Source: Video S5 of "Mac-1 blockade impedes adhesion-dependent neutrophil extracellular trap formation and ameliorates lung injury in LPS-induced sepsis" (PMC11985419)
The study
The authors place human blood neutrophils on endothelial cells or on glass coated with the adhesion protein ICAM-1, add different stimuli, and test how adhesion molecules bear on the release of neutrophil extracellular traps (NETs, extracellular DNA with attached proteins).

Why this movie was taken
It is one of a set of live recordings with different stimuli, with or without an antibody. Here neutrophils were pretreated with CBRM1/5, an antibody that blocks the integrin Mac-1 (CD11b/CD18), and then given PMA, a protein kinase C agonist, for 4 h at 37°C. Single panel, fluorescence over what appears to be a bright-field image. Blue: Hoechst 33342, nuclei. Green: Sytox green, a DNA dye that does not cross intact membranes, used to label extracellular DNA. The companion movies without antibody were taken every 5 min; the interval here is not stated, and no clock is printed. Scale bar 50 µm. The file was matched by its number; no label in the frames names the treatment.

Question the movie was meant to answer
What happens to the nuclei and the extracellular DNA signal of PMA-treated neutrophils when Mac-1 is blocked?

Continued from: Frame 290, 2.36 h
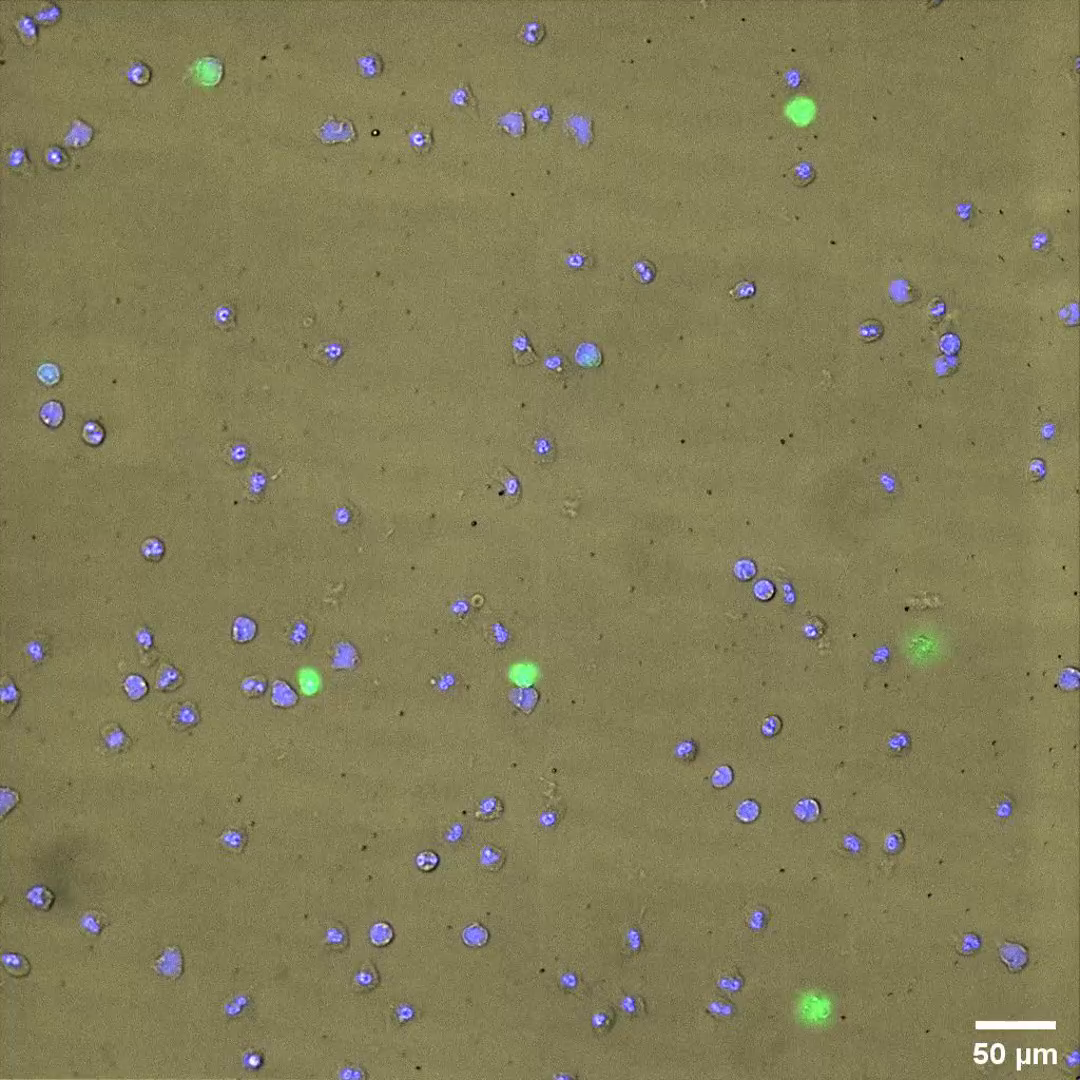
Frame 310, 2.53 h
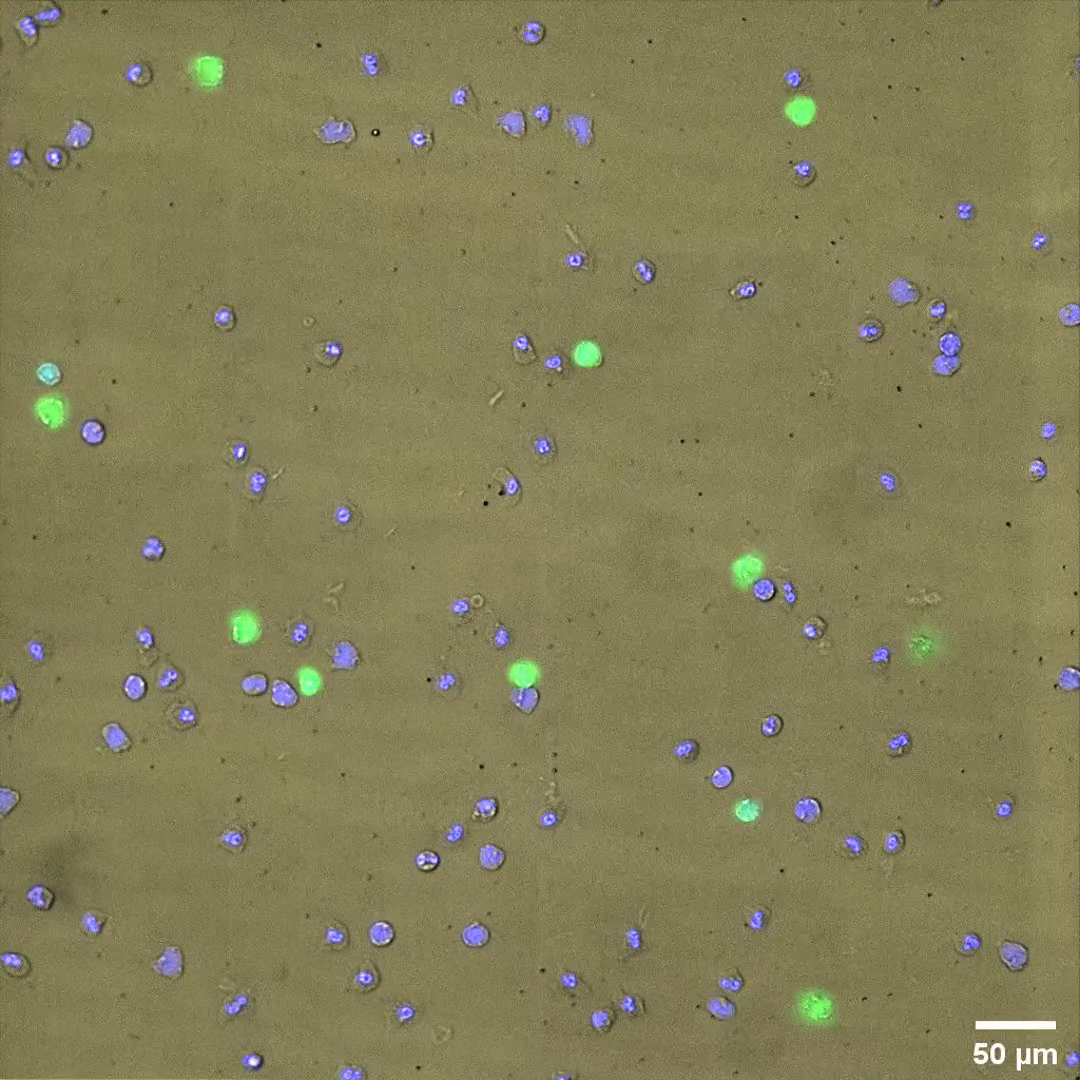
Plasma membrane failure continues as a staggered wave, with four more DNA-filled neutrophils admitting Sytox, bringing the total to about a dozen. A rounded left-edge cell and one in the lower-left group turn positive in the same recorded step, and the outer cell of the right-hand trio follows about five minutes later. Their smooth outlines give way to fuzzy edges about 20 µm across, a modest spread that suggests swollen chromatin pushing past the broken membrane. A lower-right disc stains only weakly and stays compact.

The central disc goes from one-sided to uniform Sytox in one recorded step, about five minutes, then brightens without widening, supporting a local breach through which dye reaches DNA before it escapes. The weakly stained left-edge disc hardly changes, so a breach need not progress quickly.

New cells still decondense: a lower-left neutrophil becomes an angular, lobeless mass, and another near the lower centre becomes a disc. Despite CBRM1/5, PMA keeps feeding this pathway, yet most membrane failures still leave DNA close to the cell; whether Mac-1 blockade restrains its spread needs the control.

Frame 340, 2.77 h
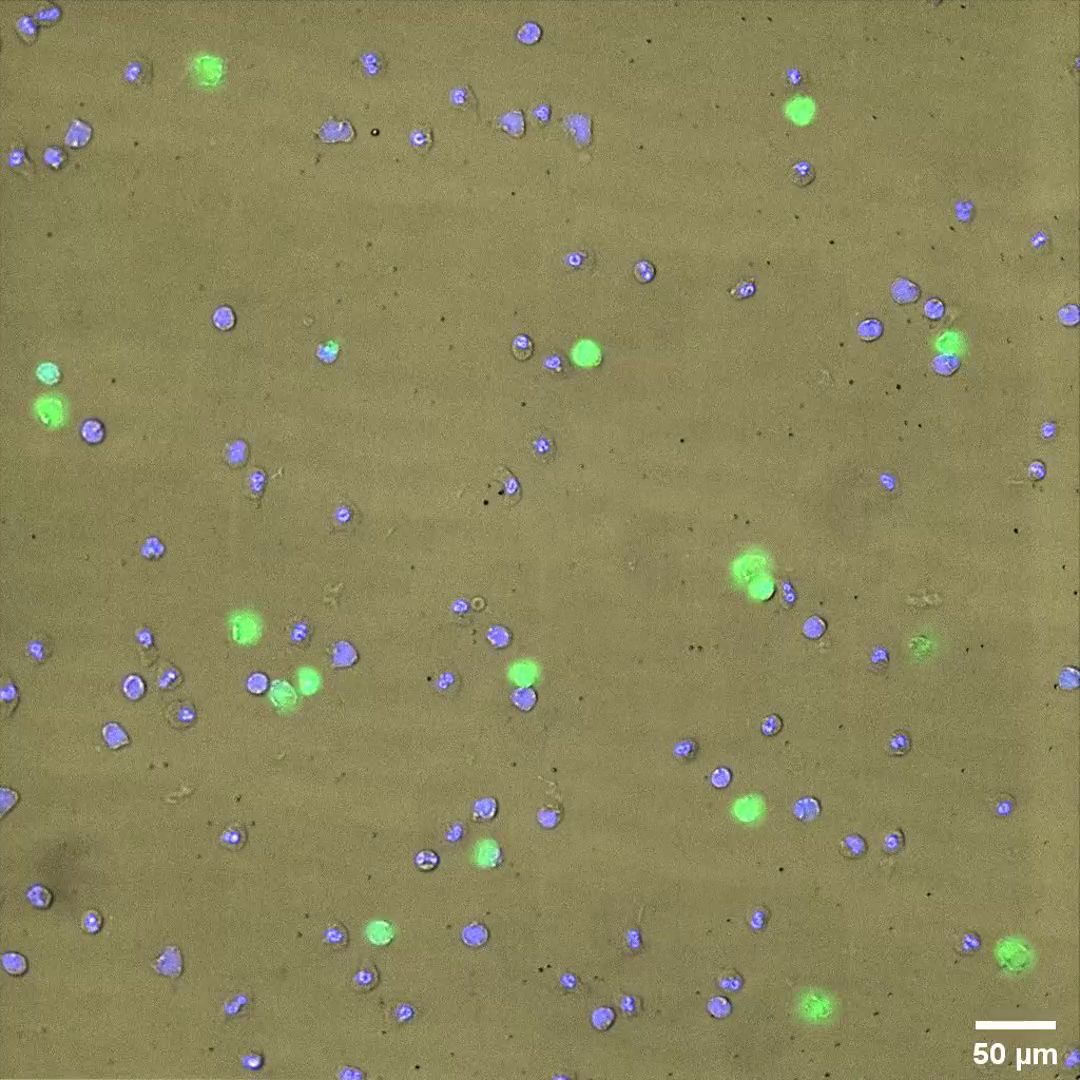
The staggered wave of membrane failure is accelerating: seven more neutrophils admit Sytox clearly in about 15 minutes, bringing the total to 19. The large cell at the far lower right first stains along one side, then in the next recorded step becomes a ragged cloud about 26 µm across, showing that a local breach can progress to real DNA spread. The weakly stained lower-right disc likewise brightens and widens to roughly 20 µm in one step, so its compact form was a stage, not an endpoint. The middle cell of the right-hand trio, touching its neighbour's NET, lights up as a smooth disc and stays compact.

Decondensation is still recruiting cells. Several lobed, spread neutrophils, including one left of the first NET, become smooth discs. One cell left of centre passes from lobes to one-sided Sytox within about ten minutes, far faster than the central disc, so the wait before rupture varies widely.

Mac-1 blockade is clearly not stopping PMA-driven death and some NET release, although many nuclei remain lobed; any slowing still needs the control.

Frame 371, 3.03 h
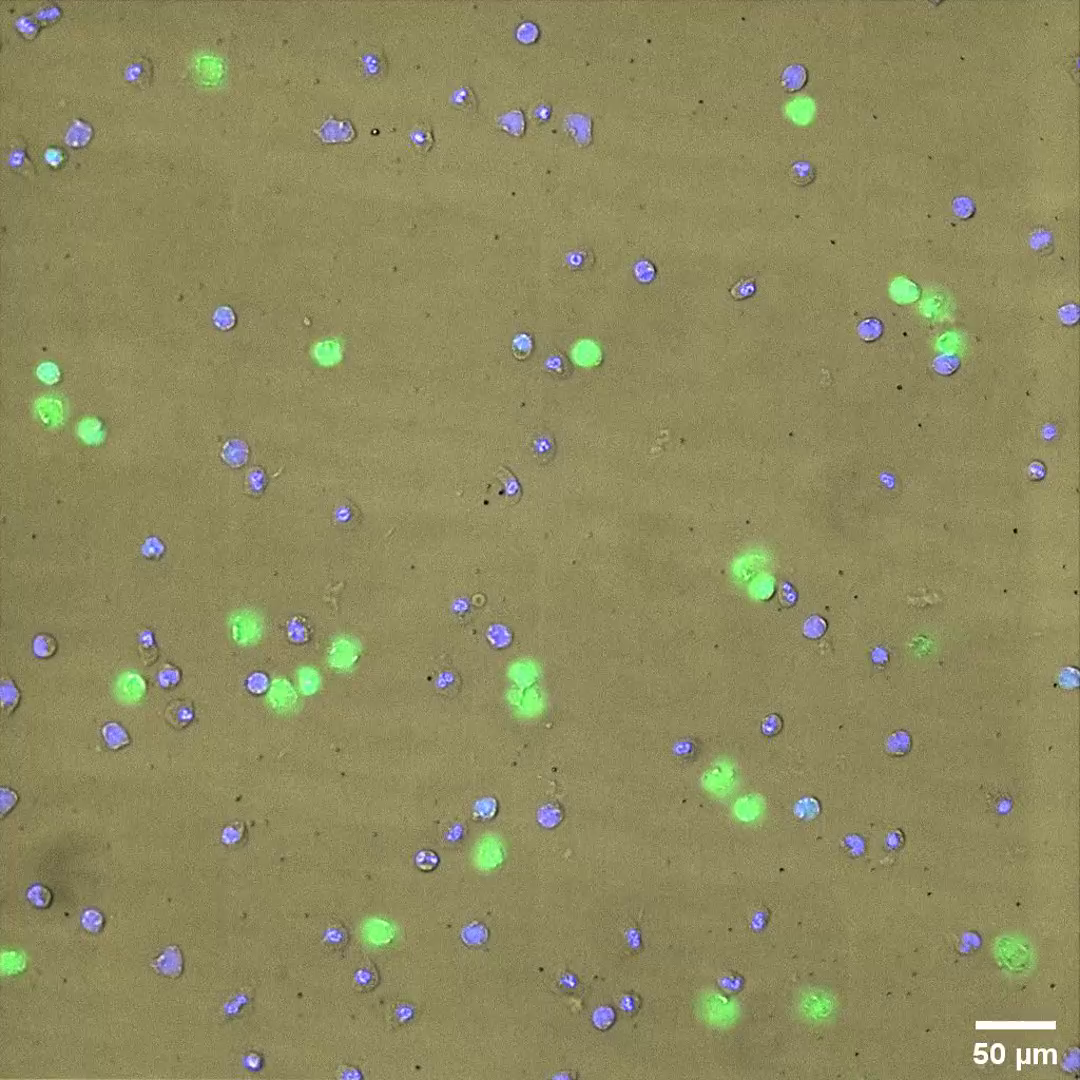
Membrane failure is now the dominant change: 14 more neutrophils admit Sytox in about 16 minutes, bringing the total to 33, roughly a third of the field. Rupture takes two forms. Two lower discs, one beside an earlier positive cell, lose their crisp rims while staining only faintly. By the next recorded step they are bright, ragged clouds about 25 µm across, probably because large breaches let chromatin expand as dye is still binding. The lower cell of the pair below the centre makes that change in one step. By contrast, two discs near the lower centre and right stain weakly and stay compact, fitting small leaks.

Recruitment also continues, with three lobed cells on the right, including the one above an early Sytox-positive cell, becoming smooth discs. The clouds stay local, so DNA may remain tethered to debris or the surface.

Despite CBRM1/5, PMA is driving widespread rupture; only the control can show whether fewer or smaller NETs form.

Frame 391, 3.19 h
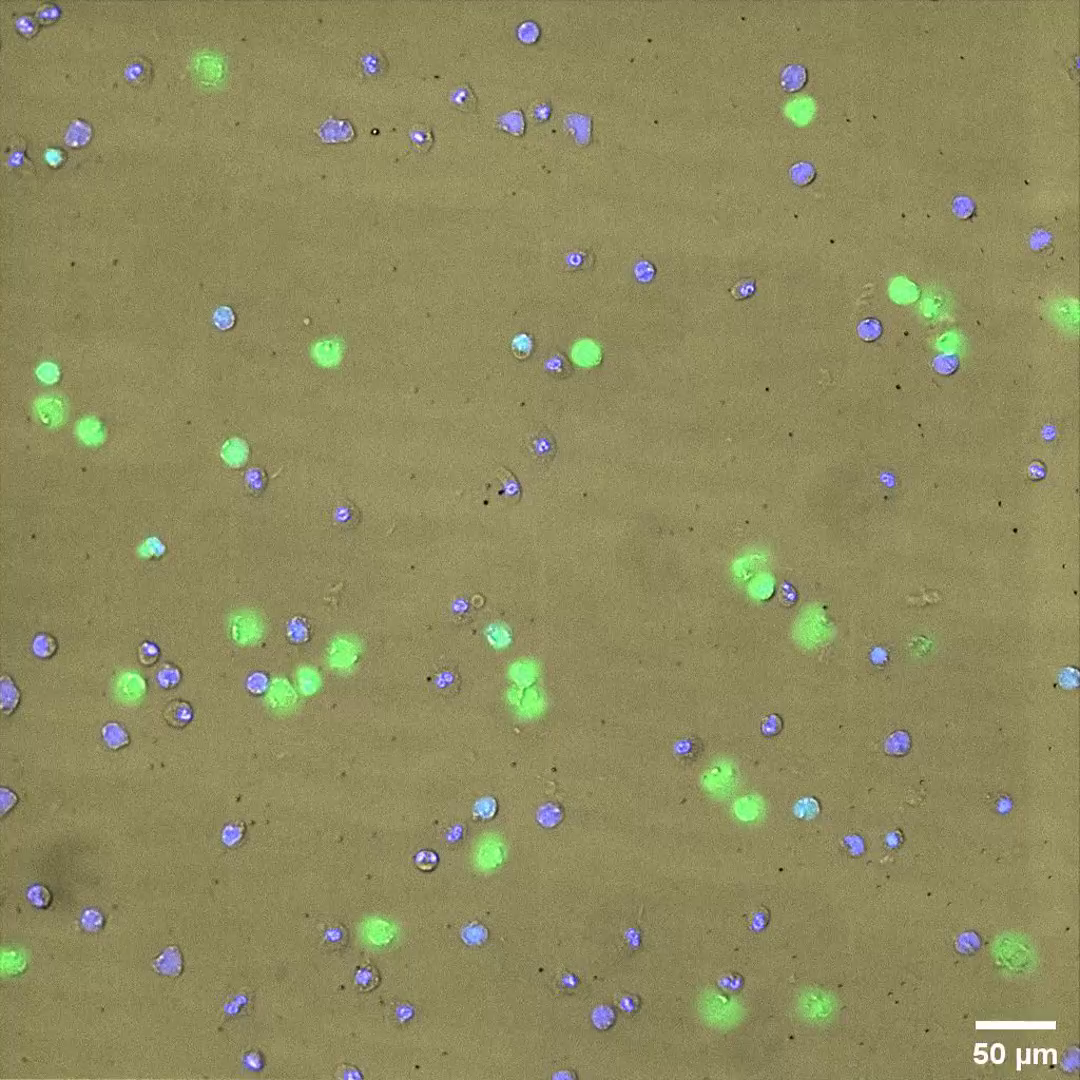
Membrane failure continues at a steady pace: about six more neutrophils stain clearly in ten minutes, bringing that total to about 39, and roughly five others leak only weakly. The disc below the right-hand trio spreads to nearly 30 µm while still dim, then brightens at about that size. This supports the earlier idea that a large breach frees swollen chromatin before dye binding is complete. A left-hand disc instead brightens in place at about 18 µm, as expected if dye enters through a small leak while most DNA stays in.

A third form appears in a smaller cell farther left: Sytox-stained material bulges from one side while the rest still shows mainly Hoechst, so DNA is probably escaping through a single hole. A fourth is quieter: two small cells on the right take up a little Sytox while their DNA stays only about 10 µm wide, so their membranes are failing without the usual swelling.

Recruitment persists, with one upper-right and one lower-right neutrophil losing their lobes to become smooth discs. Under CBRM1/5, many nuclei remain lobed even now, but donor or cell-to-cell variation could explain that as well as Mac-1 blockade.

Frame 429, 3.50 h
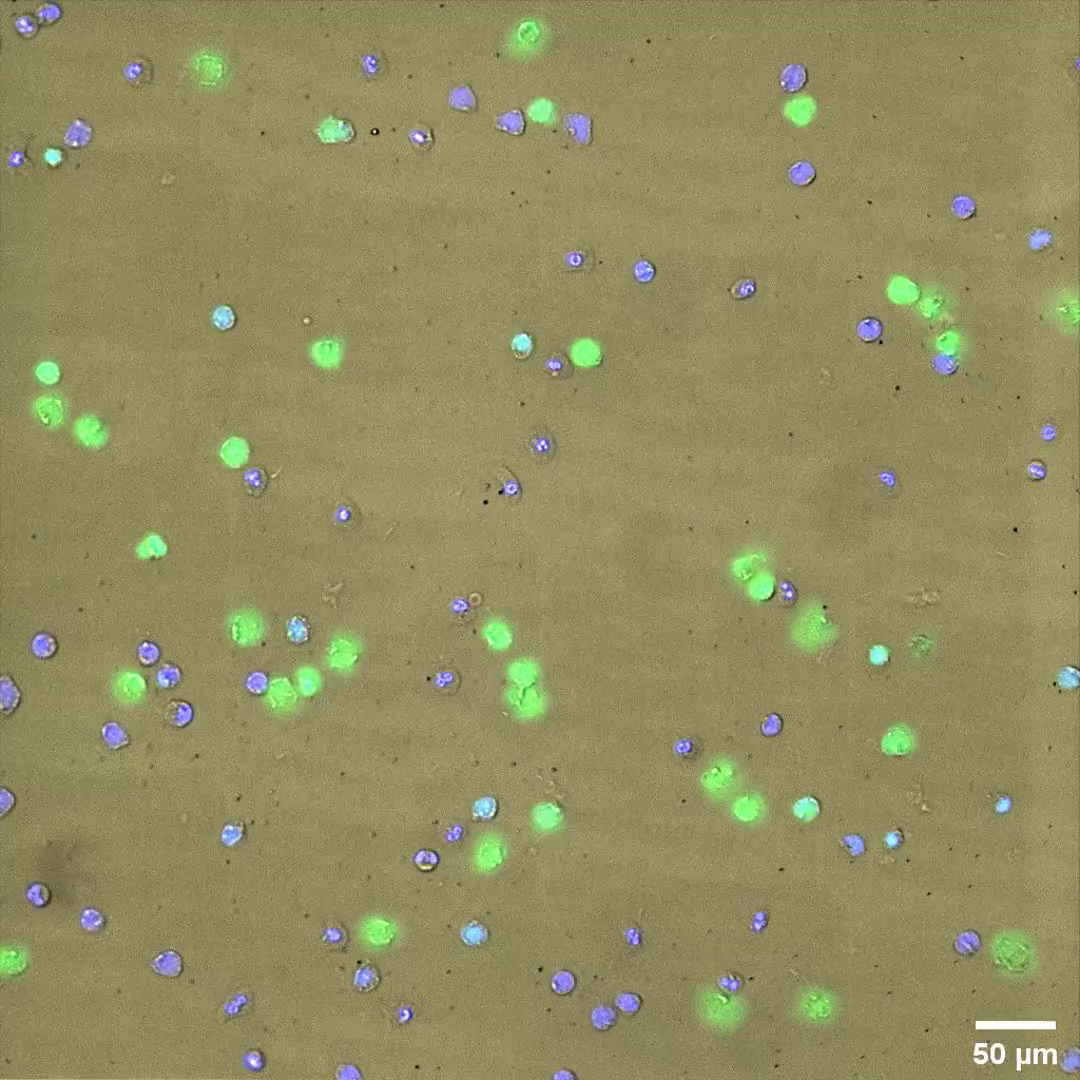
Membrane failure continues at about the earlier pace: about ten more neutrophils stain clearly over three recorded steps, some 15 minutes, bringing the total to about 49 and a few weak leakers beyond that, close to half the field. The top-edge disc bursts within one recorded step into a cloud about 30 µm across. By contrast, two discs, one at the lower right and one near the lower centre, first stain on one side, then light up fully one step later and spread to just over 20 µm, fitting breaches that begin locally and widen.

An angular upper-left cell becomes Sytox-positive, also from one side, while keeping its spread outline, so rounding up is common but not required before rupture. The smaller left-hand cell with the bulge is now fully Sytox-stained yet still lopsided, supporting a one-sided breach.

Recruitment persists: an upper-central neutrophil goes from lobes to Sytox within about ten minutes, and its left neighbour becomes lobeless. Some earlier weak leakers, including two small cells on the right, now stain strongly while their DNA stays compact, so dye can fill a cell without DNA being expelled. The steady rate gives no sign yet that the supply of primed cells is running out; it says nothing by itself about Mac-1 dependence.

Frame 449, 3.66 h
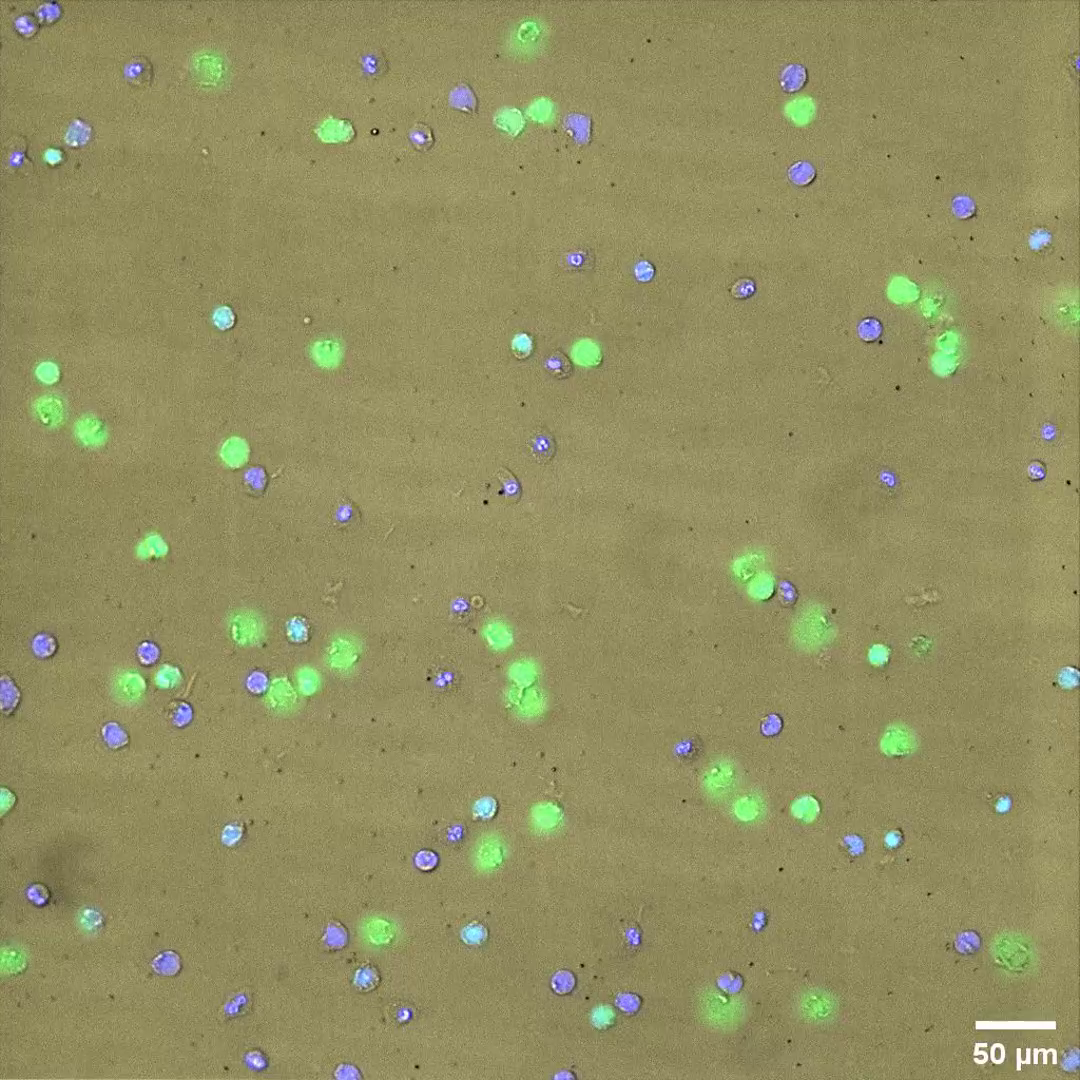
Membrane failure continues at a steady or slightly faster pace: about eight more neutrophils stain clearly in ten minutes, bringing the total to about 57, half the field. The last decondensed cell in the upper-right chain stains in one recorded step and brightens in the next, while widening only slightly to about 18 µm. This fits dye entering through a limited breach while most chromatin stays in place.

The angular, lobeless cell at the upper centre first draws in and gains a bright rim, leaving a short tail, and one step later becomes Sytox-positive at about 20 µm. Partial retraction of a spread cell therefore came just before its membrane failed, unlike the upper-left cell that ruptured while still spread. A lower-left neutrophil shows Sytox mainly on one side, with a slight haze, probably a local leak. None of these three forms a wide cloud yet.

Recruitment persists too: one neutrophil near the lower edge and another left of centre lose their lobes and broaden. Other nuclei still keep compact lobes late under CBRM1/5, but without the control that could be slower or weaker PMA responses rather than protection by Mac-1 blockade.

